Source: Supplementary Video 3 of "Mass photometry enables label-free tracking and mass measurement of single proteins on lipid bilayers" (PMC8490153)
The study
The authors image purified dynamin-1, a roughly 100 kDa membrane-remodelling GTPase, on a flat supported lipid bilayer (DOPC/DOPS) on glass, without labels. Each frame is divided by the median of surrounding frames to remove the static glass background. They follow single protein complexes and estimate their mass from spot contrast.

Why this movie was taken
It is a zoom on a later section of a longer recording of wild-type dynamin-1, made on a custom-built microscope after adding protein with minimal mixing. There are no cells and no fluorescence. Single panel, greyscale: contrast runs from -0.030 (black) to 0.010 (white). Protein complexes appear as dark diffraction-limited spots; stronger dark contrast is read as greater mass. Outer lobes belong to the optical spot shape, and faint particle-like background features can occur. The printed clock runs from 0.000 to 0.775 s, about 3.1 ms per frame, so playback is slowed. Scale bar 1 µm. The file has 251 frames, fewer than the frame range in the caption implies.

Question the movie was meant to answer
How do the position, contrast and number of dynamin spots on the bilayer behave over less than a second?

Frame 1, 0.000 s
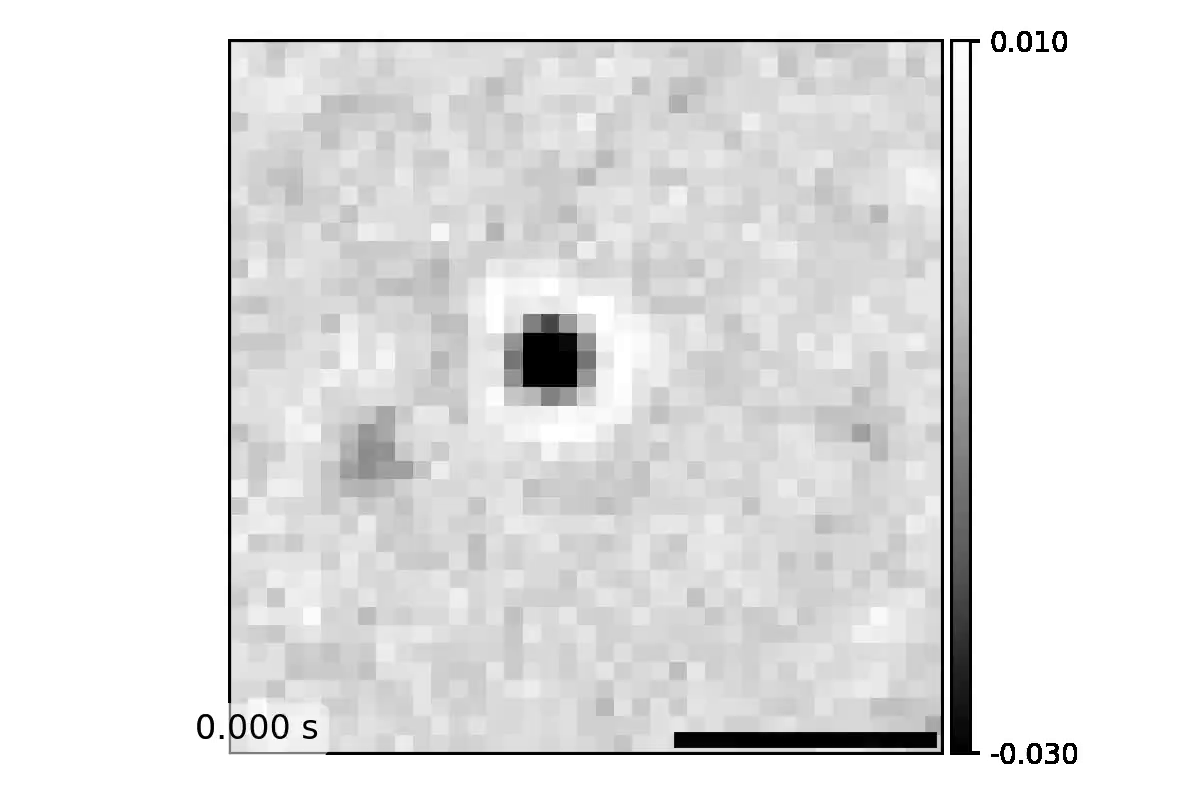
Dynamin-1 is the GTPase that helps cut endocytic vesicles from the plasma membrane. From other work, its pleckstrin-homology domain binds acidic lipids, its stalks join molecules into dimers and tetramers, and these can polymerise into helices around the necks of budding vesicles, where GTP hydrolysis drives constriction and fission. Here purified dynamin meets a flat bilayer whose negatively charged DOPS attracts the protein, with no neck to wrap. Complexes held this way can slide with the fluid lipids, so the recording can ask how they move, whether they meet or part, and whether their mass changes, all without a label.

At the start, two complexes of very different size probably share this patch of membrane. One scatters so strongly that its centre reaches the dark limit of the scale (-0.030), so it is probably a large oligomer of many subunits, though its full mass cannot be read from the display. About 0.7 µm away, a much weaker spot is probably a smaller assembly; a background feature is possible until it is seen to persist and move. Because the median division removes anything stationary, the large complex must change position or be present only briefly within that time window. One frame cannot yet show diffusion, binding or growth.

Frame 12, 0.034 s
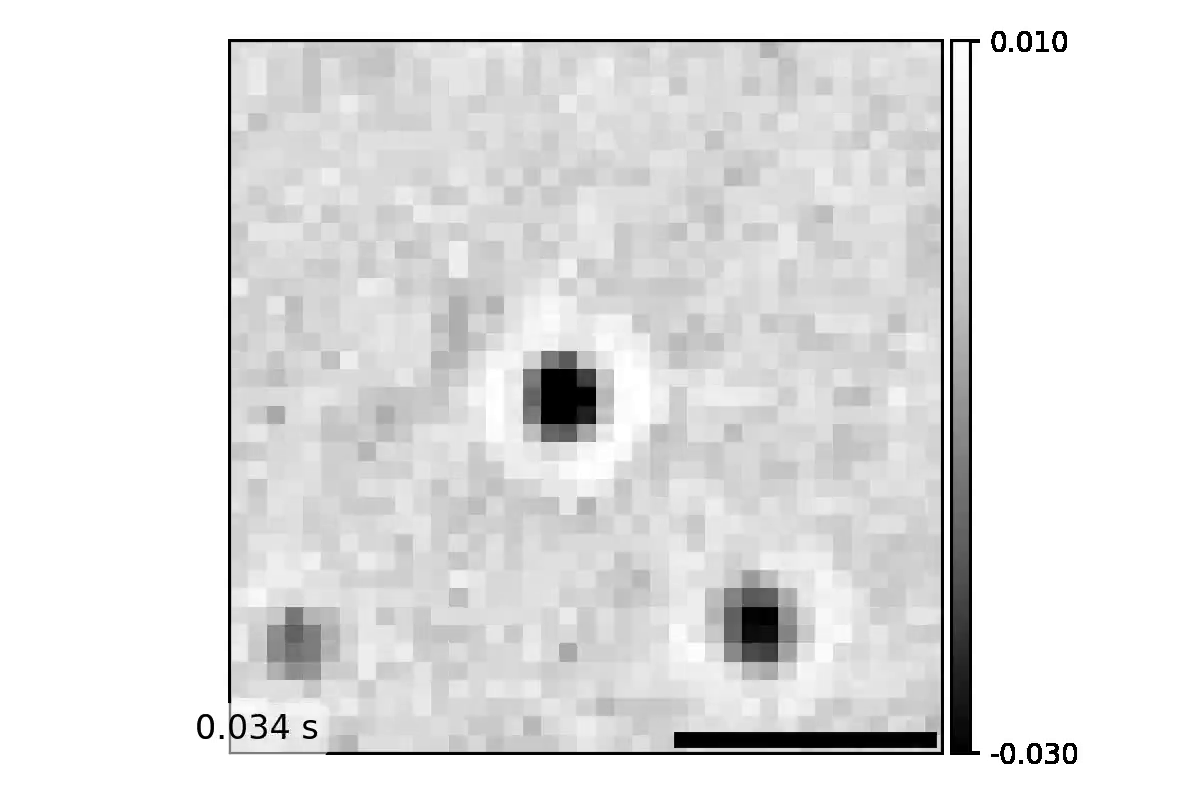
The large dynamin complex stays on the bilayer and drifts about 0.17 µm in 34 ms in small steps, as expected if it diffuses with the fluid lipids it holds. Many lipid contacts probably make it slow, but one net displacement is a weak measure of mobility. Its centre remains at the display limit, so modest subunit gain or loss would be hidden.

The earlier weak spot is no longer visible by 0.006 s, so it may have left, moved too fast to register clearly, or been background. From 0.022 s, smaller complexes appear farther out. One of them, about 1.1 µm from the large complex, keeps a modest, nearly steady contrast from 0.022 to 0.031 s while compact, then more than doubles within one exposure and reaches the display limit by 0.034 s. Slowing would not double a spot that was already compact, so a second complex has probably met it, from the membrane or from solution. A faint spot between it and the large complex at 0.028 s could be that partner, but no approach is seen, and two unresolved neighbours would look the same as a bound pair.

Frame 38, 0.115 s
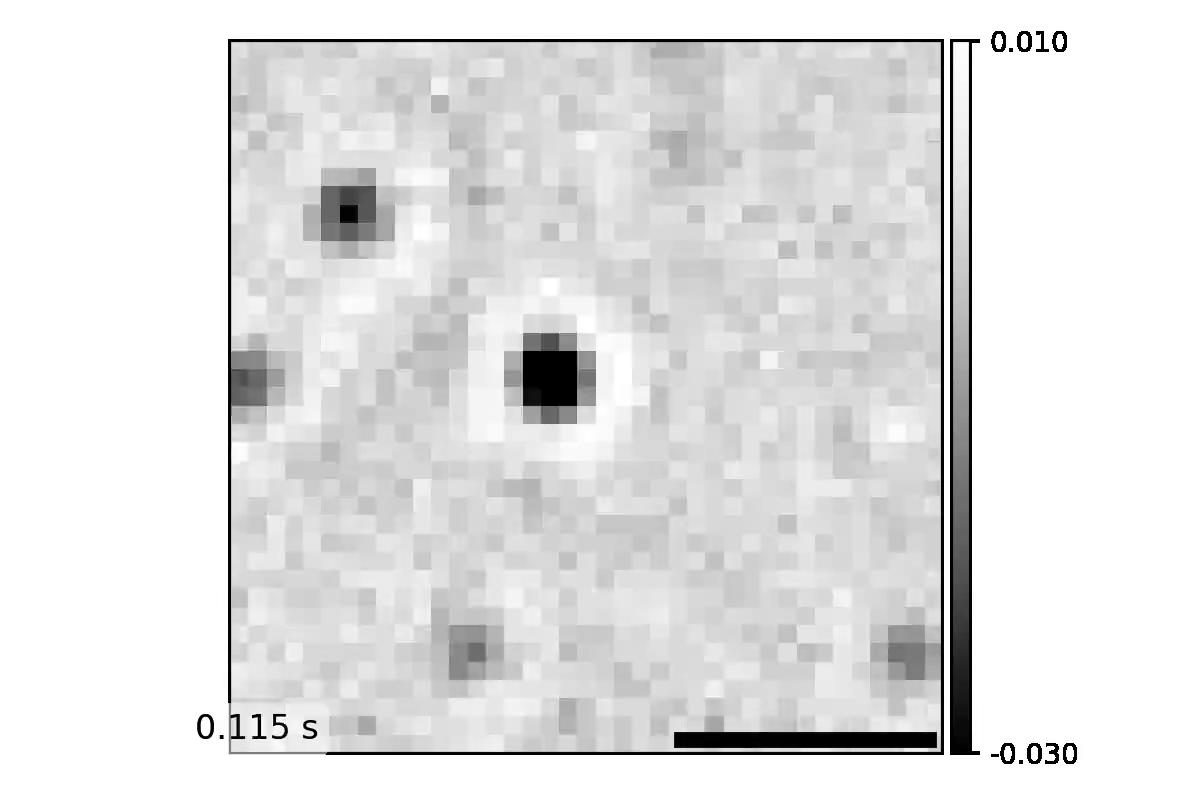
Dynamin complexes probably pair for a few milliseconds and part again, while the large oligomer barely moves. The complex that had darkened stays compact and saturated until 0.040 s, stretches from 0.043 to 0.050 s, and at 0.053 s two separate complexes lie about 0.4 µm apart, one near the contrast seen before the darkening. Both fade and are gone by 0.059 s. Two complexes that met, stayed together or unresolved for under 20 ms, and slid apart explain this better than one blurred complex, but binding is not proven and no stable assembly results.

The large oligomer stays within about 0.06 µm from 0.025 to 0.109 s and ends about 0.09 µm from its start. Size alone does not set such pauses: one much weaker complex holds almost still from 0.031 to 0.102 s, then slips aside by 0.105 s and is gone from its place, and another does so near the far edge from 0.081 s onward. Both were probably pinned, perhaps by a bilayer defect or the glass.

Other small complexes last only one to five exposures. One can be followed from 0.081 to 0.093 s as it shifts by about 0.2 µm and fades; others come within about 0.4 µm of the large oligomer near 0.071 s and leave. None is seen joining it.

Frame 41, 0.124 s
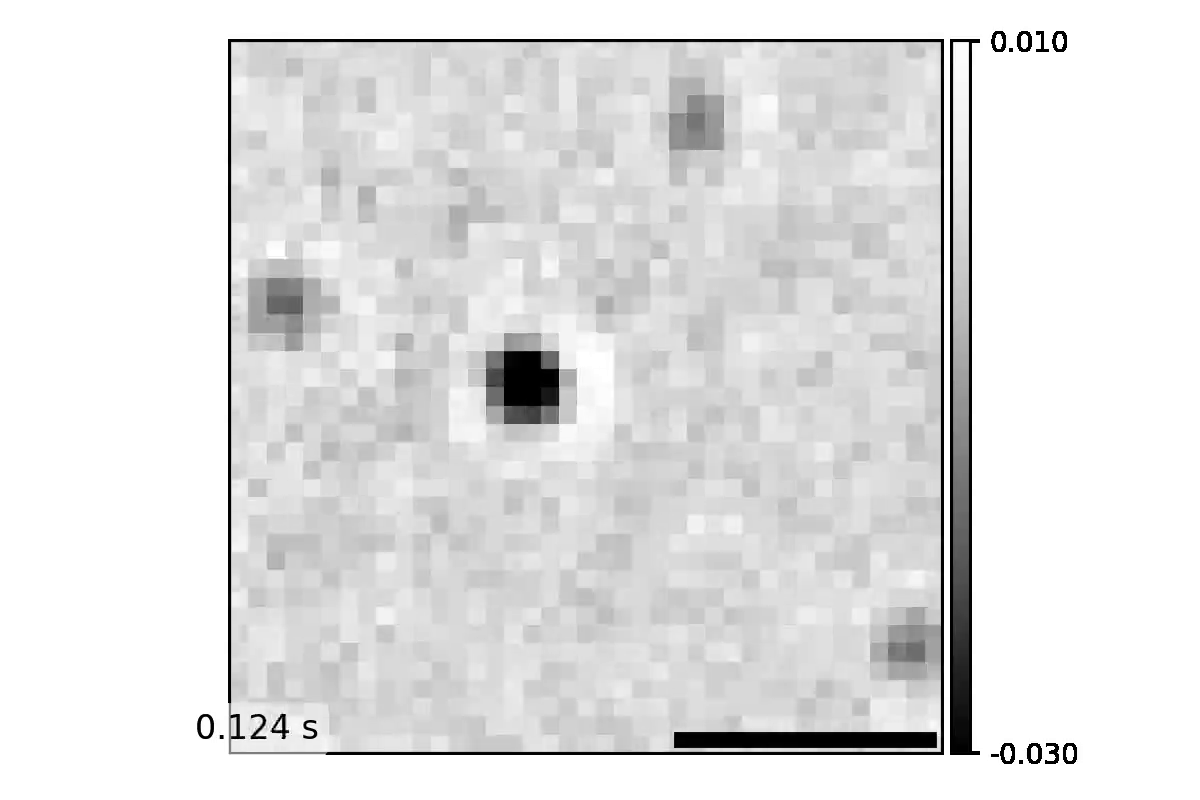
The smaller dynamin-1 complexes move or exchange within milliseconds, while the large oligomer stays and shifts only about 0.1 µm in 9 ms. The strongest of the small complexes, its centre at or near the display limit, holds its place until 0.118 s. By 0.121 s only a faint trace remains there, as another faint spot appears about 0.4 µm away. That second spot becomes compact by 0.124 s but stays weaker than the original. One complex dividing a single exposure between both places could explain this, but the jump is long for lipid-linked diffusion. Detachment followed by arrival of another complex is also possible, as is movement of the complex that faded at the nearby edge. The weaker signal therefore does not prove subunit loss or a split.

A streaked, faint signal on another side of the oligomer becomes compact by 0.124 s, probably one fast complex slowing. Another small complex barely moves throughout, again showing that small size does not guarantee high mobility.

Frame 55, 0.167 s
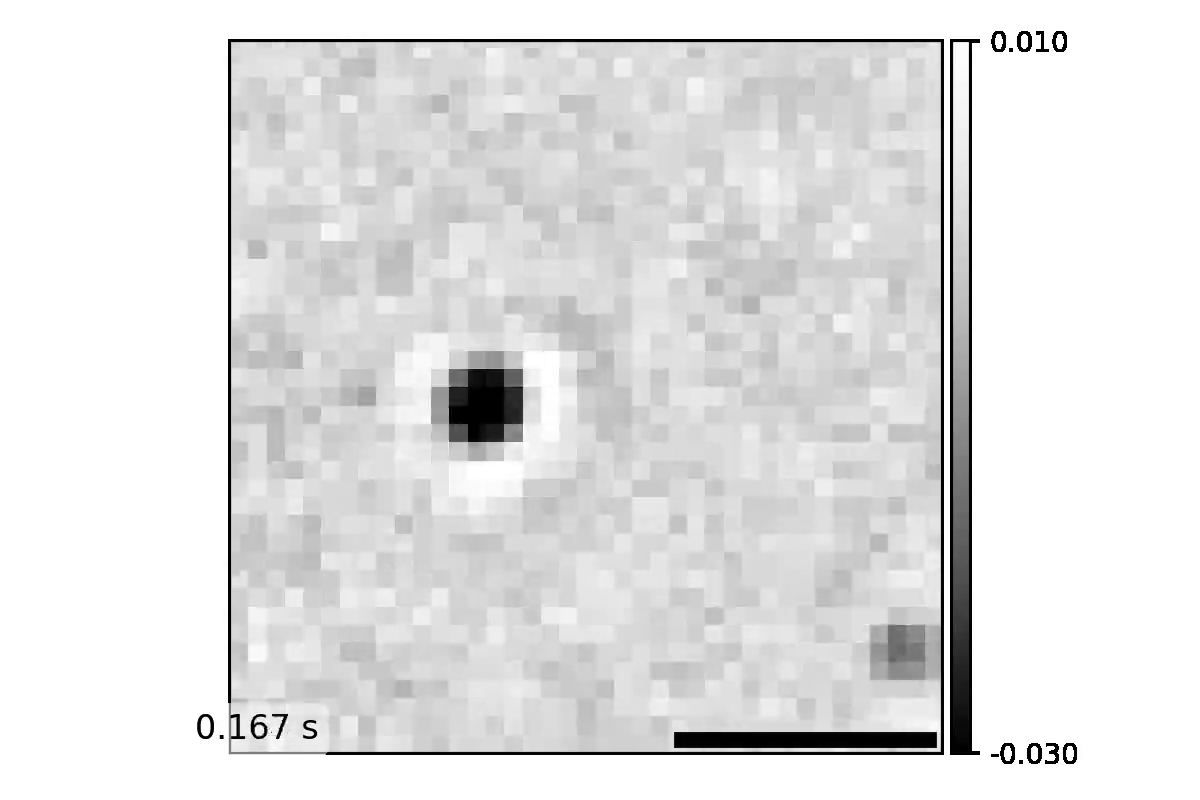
The patch loses most of its small dynamin-1 complexes while the large oligomer stays bound. The oligomer jumps about 0.12 µm in one exposure at 0.133 s and steps back within the next 6–10 ms, then drifts nearly 0.2 µm between 0.143 and 0.167 s. A random walk can produce such reversals and unequal stretches. A weak signal lies against its rim at 0.149 s only, on the side toward which it then steps; the oligomer sliding during the exposure or a small complex passing could each explain this. It leaves no lasting change, so nothing supports capture or release of subunits, though the saturated centre would hide small changes.

One compact complex smears into a streak at 0.130 s, and a spot reaches the nearby edge of view by 0.133–0.136 s, in the direction of the streak. It therefore probably slid out of view rather than unbinding. Another complex appears elsewhere at 0.140 s, is compact at 0.143 s and gone by 0.146 s. The complex near the far edge is last seen at 0.133 s, so it may also have slid out of view.

One small complex about 1.8 µm from the oligomer stays nearly fixed throughout, probably pinned. The falling count therefore mixes departures and fast motion, and does not prove net unbinding.

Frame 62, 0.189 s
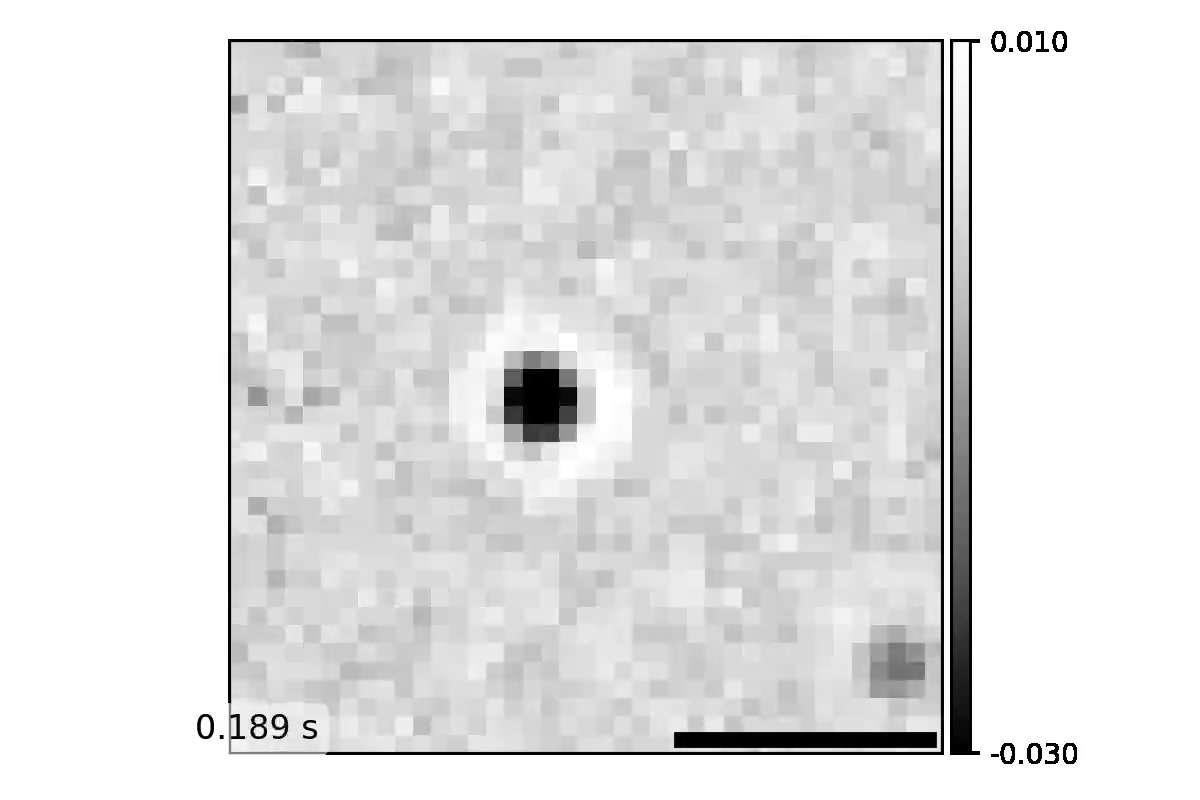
The large dynamin-1 oligomer keeps diffusing on the bilayer in uneven stretches. It stays within a few hundredths of a micrometre until 0.174 s, has shifted about 0.14 µm by 0.180 s, steps partly back by 0.183 s, then moves on to end about 0.2 µm from where it began. That reversal fits thermal wandering better than steady drift. Its centre remains saturated, so its compact shape argues against a large break-up but cannot exclude small subunit changes.

The small complex far from the oligomer is less firmly held than I suggested. It narrows toward the edge of the view at 0.174 s, is absent at 0.180 s, and a spot of similar contrast is back by 0.183 s, about 0.06 µm from the old place. Probably the same complex briefly slid out of view and returned; detachment and rebinding of another complex at a sticky site is also possible. Similar contrast suggests similar mass but not identity. No other complex persists nearby, and no contact is seen.

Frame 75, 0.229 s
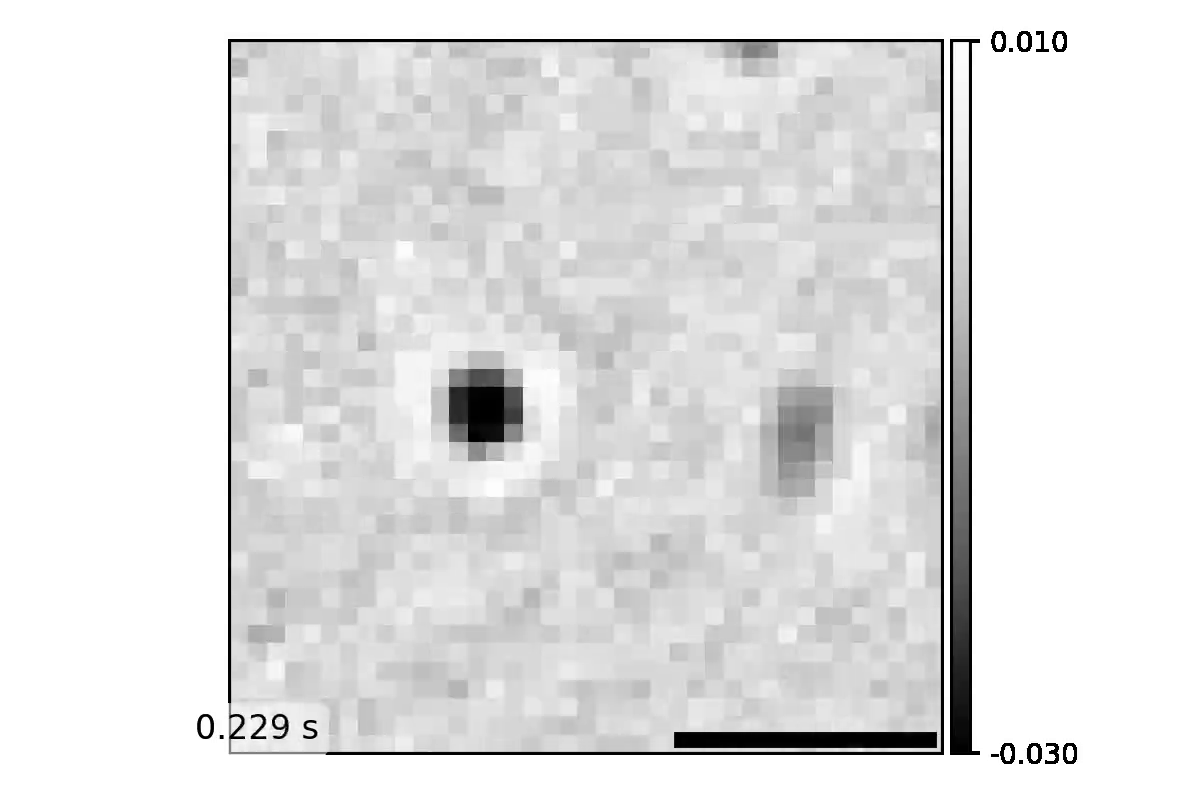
The large dynamin-1 oligomer keeps wandering on the bilayer while small complexes briefly vanish and then reappear around it. The oligomer shifts about 0.1 µm by 0.195 s, holds to 0.202 s, steps back and forth, and ends about 0.2 µm from its start. Its centre stays saturated, and no small complex is seen touching it.

The formerly near-stationary complex leaves by 0.192 s and none is seen there again, so the site was at most a temporary hold. Small complexes then show at opposite edges from 0.205 and 0.211 s and elsewhere at 0.217 s. By 0.220 s these places are empty, and at 0.223 s a weak complex lies about 0.4 µm from the last edge position. That jump is long for 6 ms of lipid-linked diffusion, so a new arrival is equally possible.

At 0.226 s two faint signals lie about 0.45 µm apart, one at that weak complex's place. By 0.229 s they are replaced by one elongated signal between them, as dark as the two together. Two small complexes meeting would explain this; one complex smeared by fast motion should have become paler. A bound pair is not shown.

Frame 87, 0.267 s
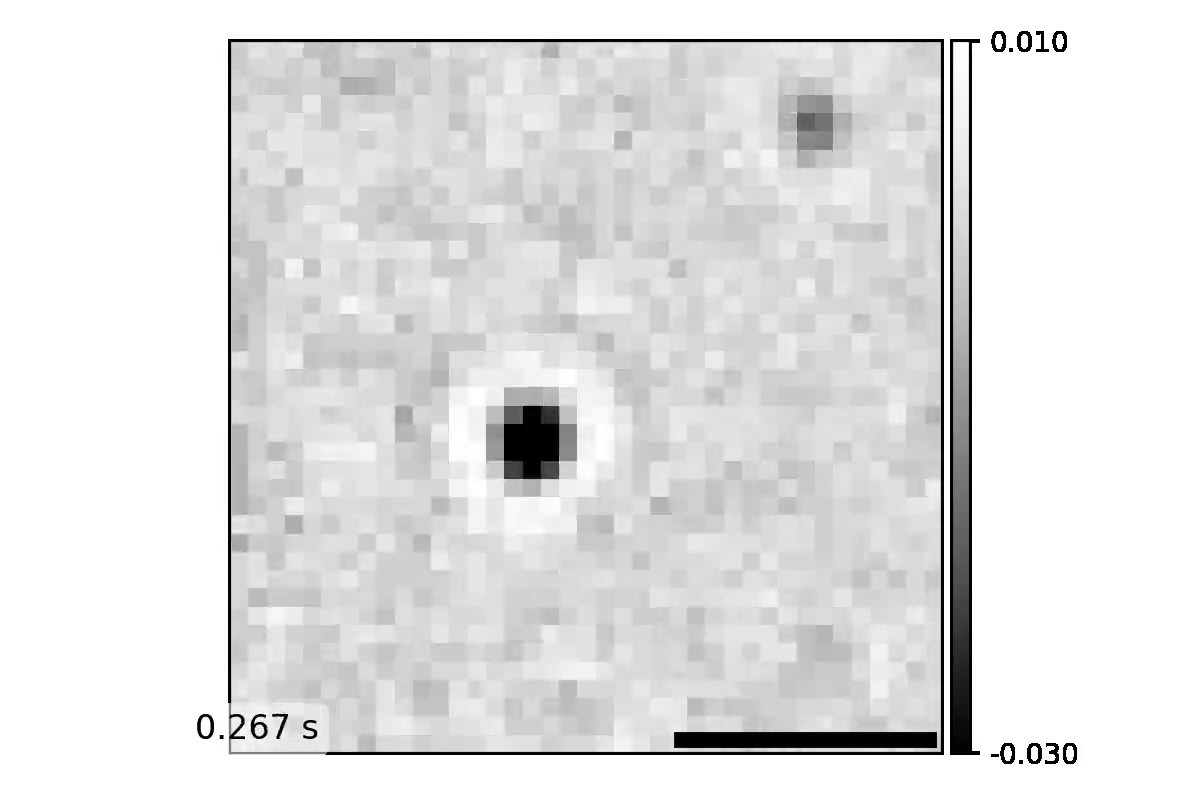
The large dynamin-1 oligomer stays on the bilayer and diffuses in small steps that happen to add up, ending about 0.22 µm from its start in 38 ms. No step over about 6 ms exceeds roughly 0.1 µm. Its centre remains saturated and no complex is seen reaching it.

A smaller complex, already partly in view at the edge at 0.229 s, is the most persistent neighbour now. It shifts back and forth by about 0.1 µm until 0.260 s, and a compact spot is then fully in view by 0.267 s, about 0.35 µm away. Probably this is the same complex after an unusually long step, but replacement by another cannot be excluded. Its mass was unreadable while the edge cut it off, so growth cannot be judged.

The elongated signal becomes compact and darker for one exposure at 0.233 s, then falls to about half that contrast at 0.236 s and is gone from its place by 0.239 s. This fits two small complexes overlapping briefly and parting again. It makes a stable heavier assembly unlikely, though detachment or fast sliding could also have ended it.

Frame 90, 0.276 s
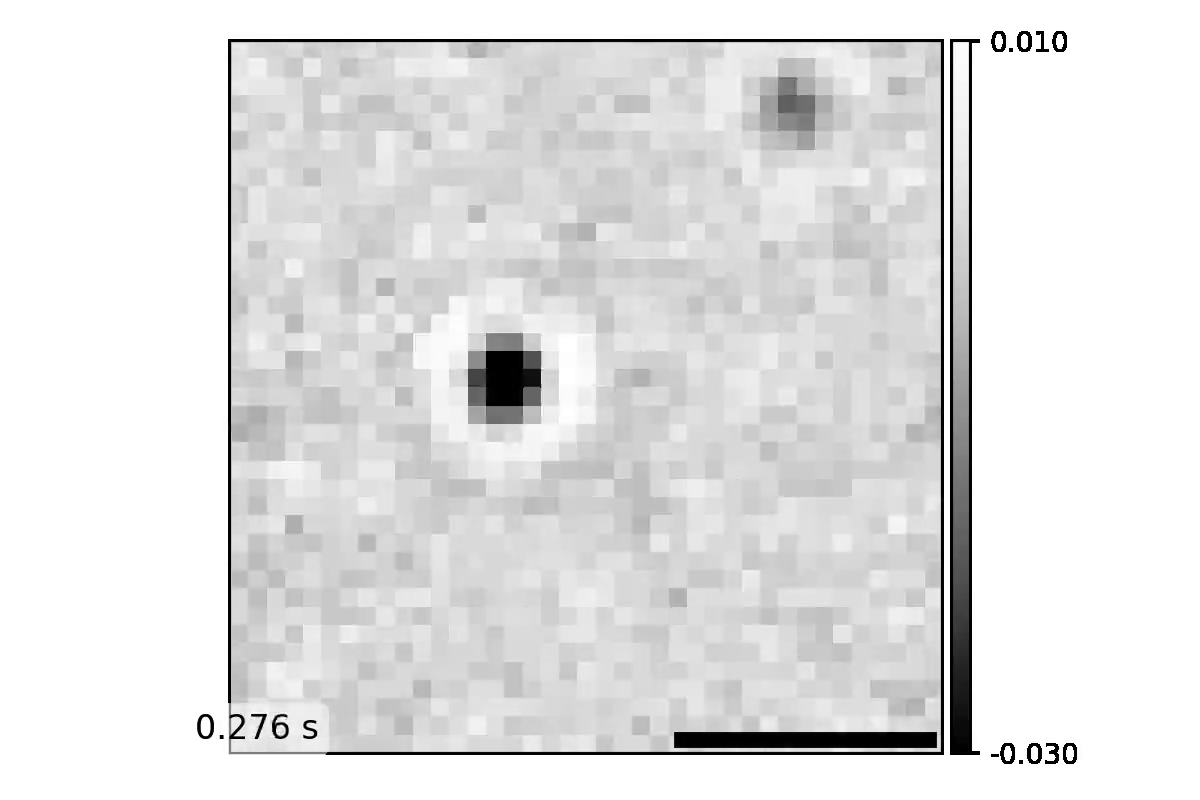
The large dynamin-1 oligomer makes its fastest run so far, about 0.26 µm in 9 ms, through three steps of 0.08–0.10 µm that all lie broadly in one direction. A random walk produces such runs by chance, and nothing known about dynamin predicts directed travel on a flat bilayer. The run does show that so heavy an assembly stays mobile, so its earlier pauses were not permanent anchoring. Its centre remains saturated.

The smaller complex now stays fully in view for four consecutive exposures. It shifts about 0.08 µm, barely moves, then steps about 0.15 µm. Its contrast stays near half the display limit, so it shows no clear gain or loss of mass, and it remains more than 1 µm from the oligomer.

Another complex is compact at the edge only at 0.270 s, leaving at most a faint trace by 0.273 s. It may have slid out of view or detached, or that exposure may have caught a brief binding.

